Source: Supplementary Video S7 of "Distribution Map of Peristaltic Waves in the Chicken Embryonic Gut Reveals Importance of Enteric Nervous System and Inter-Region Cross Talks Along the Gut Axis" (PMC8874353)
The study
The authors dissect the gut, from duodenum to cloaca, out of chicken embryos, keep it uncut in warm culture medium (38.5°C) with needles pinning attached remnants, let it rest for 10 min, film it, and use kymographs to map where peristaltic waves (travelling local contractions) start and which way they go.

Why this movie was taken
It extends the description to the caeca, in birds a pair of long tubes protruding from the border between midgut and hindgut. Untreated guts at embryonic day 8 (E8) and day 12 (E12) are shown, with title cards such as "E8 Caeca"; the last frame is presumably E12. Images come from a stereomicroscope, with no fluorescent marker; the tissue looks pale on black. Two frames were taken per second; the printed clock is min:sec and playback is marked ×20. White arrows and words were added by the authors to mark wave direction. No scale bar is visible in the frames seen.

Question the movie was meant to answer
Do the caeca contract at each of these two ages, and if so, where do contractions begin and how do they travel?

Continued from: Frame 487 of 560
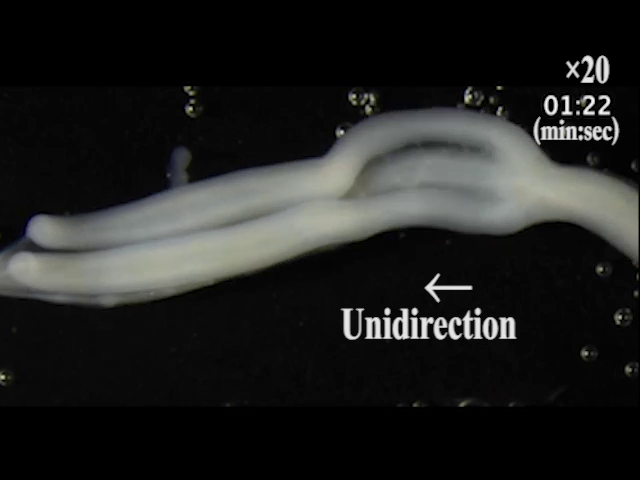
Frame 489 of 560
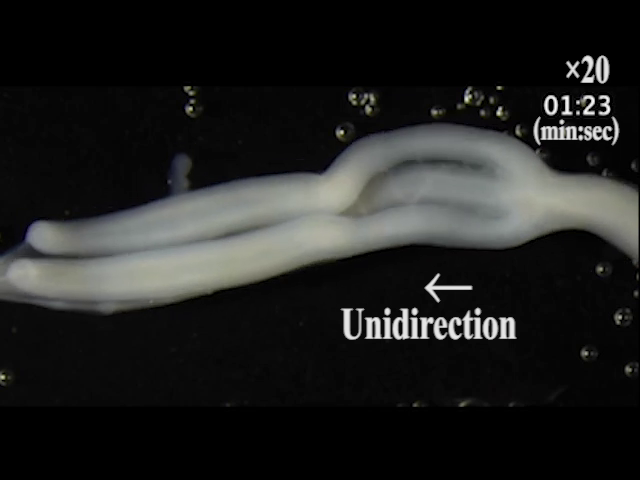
The contraction in the nearer caecum is nearing the boundary between its basal and distal parts. A small dip forms close to that boundary on the edge facing the other caecum, while the hollow closer to the base on the outer edge flattens. Muscle ahead tightening as muscle behind relaxes would do this, and it continues the base-to-tip movement followed from the junction. The farther caecum lies against this spot, so a roll could exaggerate the dip.

The bases and adjoining hindgut drop quickly together within about a second, while the tethered tips sink less. This reverses part of the earlier upward swing and keeps the hindgut's width nearly constant, so it is probably passive recoil as a pull from elsewhere in the gut lets go.

The farther caecum keeps its sharp angle; a ring there may be about to enter its distal part, but none has yet moved through it.

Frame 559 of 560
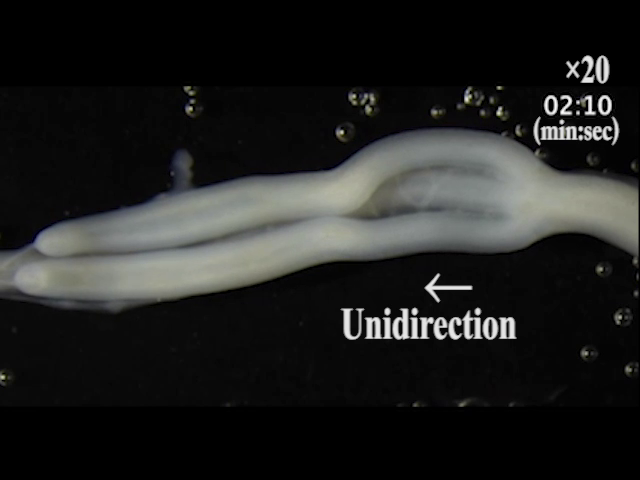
The nearer E12 caecum carries two base-to-tip contractions, one about 8 s behind the other. The first ring crosses into the distal part at about 01:29, stands well inside it by 01:39 and reaches the part near the tip at about 01:58. The second follows the same path, and like the first it can be traced back through the base to the junction, where a second pinch began at about 01:24 and also ran down the hindgut. Circular muscle is probably exciting its neighbours ahead while the muscle behind stays briefly refractory, so the waves do not turn back. Refractoriness must end within 8 s to let the second ring pass.

The end segment turns translucent again as the front approaches, with a sharp edge at 01:55 to 02:02, supporting luminal fluid being squeezed into the dead end. By 02:10 the edge is fading.

The farther caecum also carries base-to-tip waves. Three rings cross from its boundary region at about 01:25, 01:32 and 01:45, advance tipward for about 12 s each, and die after roughly a quarter of the distal part. Its first ring leads the nearer caecum's by about 4 s, and its third has no clear partner, so the two are loosely linked at most. The same tissue thus supports both bidirectional and one-way waves, depending on where firing starts.

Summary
The caeca are blind tubes whose circular muscle squeezes locally; excitation passing between neighbouring cells, probably through gap junctions, makes the squeeze travel. At E8 (00:00–06:38) the pair sways with the rest of the pinned gut, and beneath that movement the farther caecum carries five pairs of very shallow waves, one from near the tip and one from the basal half. Each pair meets on the tipward half and disappears, at about 00:56, 02:12, 03:37, 04:50 and 06:00. The nearer caecum shows fainter waves from tip toward base, out of step with its neighbour. At E12 the caeca are long and slender and quiet until 00:14, when a ring pinches the nearer caecum in mid-wall and splits into two rings moving apart. The same site fires again at about 00:22. After a rest, the bases swing upward from 01:11 and muscle at the caecal base and junction fires. Contraction then spreads down the hindgut and, in two waves 8 s apart, along the nearer caecum to near its tip by about 02:00. The farther caecum carries three base-to-tip waves that die early. Nerves may contribute, but nothing here tests that.

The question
The movie answers yes at both ages. At E8, weak waves start near the tip and in the basal half and annihilate where they meet (frames 49–312), as the authors' two arrows indicate. They indent the outline by only about one fiftieth of the visible width, less than the passive rocking, so they are hard to see by eye. Because the bases overlap the gut, the exact basal starting point is not resolved. At E12, one episode starts mid-caecum and spreads both ways, twice (frames 385–421). The later one starts at the junction or caecal base, the farther base probably first, and runs tipward in both caeca while a companion wave runs down the hindgut (frames 471–545). It did not arrive from farther down the visible hindgut; whether the ileum triggered it is unresolved.

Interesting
First, the E8 tip end initiates waves although its muscle is very young: in other work, smooth muscle actin appears at the caecal tips only at about E8.5 (PMC12680748) and caecal motion was detected only from E9 (PMC5319669). Shallow waves may have escaped notice, or this embryo may be slightly advanced. I am confident of the waves in the farther caecum, moderately so in the nearer one; staining the filmed caeca for muscle actin would test the explanation.

Second, the E12 baseward rings died before the basal–distal boundary on both firings, whereas waves from the base crossed it in both caeca. The boundary may conduct better tipward, or the mid-wall firing may be weak. Confidence is low; calcium imaging with local stimulation on either side would test it. In isolated E12 caeca, mid-caecal regions rarely start waves unless cut away from the ends, which normally pace them (PMC11903454), so the mid-wall firing here may be an escape during a pause at the base.

Third, the segment behind the nearer E12 tip turns translucent as rings approach, clears at rest, then turns translucent again. Waves may pump fluid into the dead end and stretch its wall. I am moderately confident; injected dye or beads would show flow, and draining the lumen should abolish the change.

